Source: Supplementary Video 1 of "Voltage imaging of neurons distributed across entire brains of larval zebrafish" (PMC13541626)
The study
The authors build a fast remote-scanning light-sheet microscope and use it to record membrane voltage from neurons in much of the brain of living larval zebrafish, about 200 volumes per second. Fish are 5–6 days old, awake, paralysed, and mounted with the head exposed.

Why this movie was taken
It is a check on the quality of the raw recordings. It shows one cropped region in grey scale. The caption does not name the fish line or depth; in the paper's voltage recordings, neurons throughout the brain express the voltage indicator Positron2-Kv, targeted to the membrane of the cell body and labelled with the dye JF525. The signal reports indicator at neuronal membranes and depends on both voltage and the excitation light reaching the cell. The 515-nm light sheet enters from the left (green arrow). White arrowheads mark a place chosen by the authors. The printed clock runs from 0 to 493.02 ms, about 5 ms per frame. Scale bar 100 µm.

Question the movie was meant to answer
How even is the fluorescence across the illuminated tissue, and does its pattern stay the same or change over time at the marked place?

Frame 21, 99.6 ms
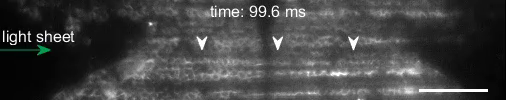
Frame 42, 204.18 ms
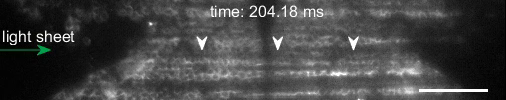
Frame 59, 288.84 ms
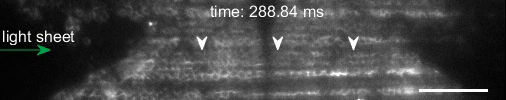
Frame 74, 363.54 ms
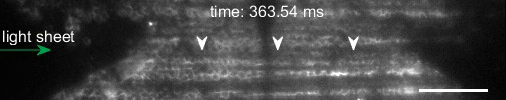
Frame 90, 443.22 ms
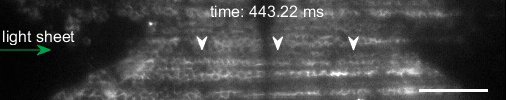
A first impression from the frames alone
One transient redistributes light among stationary neurons: a bright path between two dim ones. Frames: from about 269 to 324 ms, membrane rings along one line brighten together by up to about 12%, the cell-poor gap brightens on the same line, and rows on both flanks dim by about 5-10%. In the close-up at 288.84 ms a ring downstream of the middle arrowhead is brighter and the bright patch farther below it is dimmer. Both return by about 329 ms without cell movement. Inference: brightening between two dimmed flanks fits an object that bends or diffracts the sheet better than voltage, bleaching or a simple absorbing shadow. It lasts about a dozen frames, so in one neuron's trace it could pass for a slow depolarization or hyperpolarization.

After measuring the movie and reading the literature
Passing blood cell briefly refocuses the light sheet
In one event lasting about 60 ms, a straight streak of brain brightened by up to about 16% while strips on both sides dimmed by about 10%, most likely because a passing blood cell bent the illuminating light; the authors already plot this event as an artefact.

The cause of this single event is inferred: the heart was beating, no voltage-insensitive label was imaged, and the passing object is not visible. What is seen is clear.

From frame 54 to frame 66 a straight streak below the arrowheads brightens. At its peak, around frame 59, it is 11-16% brighter in cell-rich columns and 9% brighter in the cell-poor gap, and the rows on both sides are dimmer in 7 of 7 column bands. By frame 67 it has returned to baseline, without tissue movement. All 44 blocks along the streak brighten. Summed across rows, columns change by only -1.4% to +0.8%; the light is mostly moved sideways, though some of these small changes exceed noise. Spacing between the dark bands grows from 8 to about 22 pixels downstream, and a square-root law traces it to the lit left edge of the tissue.

A voltage change does not explain opposite signs in adjacent rows along the beam. A plain shadow does not explain the bright core. A simple optical model prefers a converging object, but leaves 46% of the variance unexplained, against 67% for a diverging and 89% for an absorbing one; its fitted origin disagrees with the spacing estimate. I claim the sign of the lens, and no size.

Supplementary Video 2, one fish and four planes, supplies the biological test. In the downstream half, bright stripes above 5% number 1,654 event-frames before BDM, none with the heart stopped, and 1,090 after recovery. Bright stripes are wider downstream in 6 of 6 plane-conditions at the three deeper planes, though not always steadily, and the shallow plane is unclear. Two dark flanks are common there but not universal.

The source paper already has the finding. Supplementary Fig. 4, linked to this video, plots upward pulses on one line and downward pulses on the next, as artefacts of small moving objects. Supplementary Note 6 proposes blood cells acting as microlenses, and the text warns that such pulses can mimic or hide spikes. The peer review file shows no stripes in fixed fish and stripes starting near labelled vessels. The nearest independent paper, PMC6158350, reports that red-cell flicker makes neighbouring lines of neurons anti-correlate.

What remains is modest: the second flank, faint outer fringes, near balance, and widening, which answers a reviewer who described constant width. These refine the authors' explanation without changing it. Main and Extended Data figures could not be opened in their published form. I score it low.

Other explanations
- Voltage change. For: similar size to Positron2 signals (about 10%). Against: beam-aligned, opposite sign in adjacent rows, gap changes too, widens downstream; the class vanishes with heart arrest (heart arrest alone could also alter activity). Probability 0.01.
- Simple absorbing shadow. For: blood absorbs green light; net losses of about 1% in some columns. Against: bright core in 44 of 44 blocks; absorbing fit leaves 89% unexplained. As sole cause 0.02; a minor absorbing or scattering part is likely.
- Diverging object. For: explains 33% of variance once its centre is free, by locking onto one dark flank at the edge of the search range. Against: needs an off-centre position and misses the bright core. 0.02.
- Debris or another moving particle. Not excluded for this single event. 0.05.
- Motion or focus jump. Against: shift of 0.02 px or less, confined wedge. Below 0.01.
- Laser or scanner fluctuation. Against: one wedge starting at the tissue edge. About 0.01.
- Compression or display scaling. Against: smooth course over 13 frames, and the authors' raw traces show the pulse. Below 0.01.

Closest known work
- PMC13541626 (source; opened): same event plotted, same cause proposed. Left over: second dark flank, outer fringes, widening and near balance.
- PMC6158350, Müllenbroich 2018 (opened): nearest independent result. Red cells make light-sheet flicker in larval zebrafish; cells on one line anti-correlate with cells on the next (-0.571 with Gaussian light, -0.013 with Bessel). Same kind of effect; in the passages read it is ascribed to absorption and scattering, and one cell's fringe pattern is not described.
- PMC13016137, voltage light-sheet review (opened): stripes from absorption, scatter or refraction.
- Miccio 2015, Ricci 2022, Taylor 2018: cited in these sources, not opened.

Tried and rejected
- Sizing the object: 46% of variance unexplained and origin at the grid edge, so no size is claimed. Earlier grids that gave absorbers almost no variance restricted the centre; a check replaces them.
- Seeing the object upstream: no change beyond noise at x 60-110 in 20-row averages; finer rows at x 85-122 show only scattered, unaligned deviations in dim pixels. At x 122-132 dark flanks are present and the net is -1.3% (3 SD).
- A second event: none in frames 23-100.
- Two flanks in Video 2: 13-75% of bright event-frames above 5% have both flanks below -2%; 0% to 93% by band and plane in the finer count, mostly 25-70%. Many stripes there overlap, so the two-flank form is common but not universal.
- First load of Video 2 ran out of memory, redone.

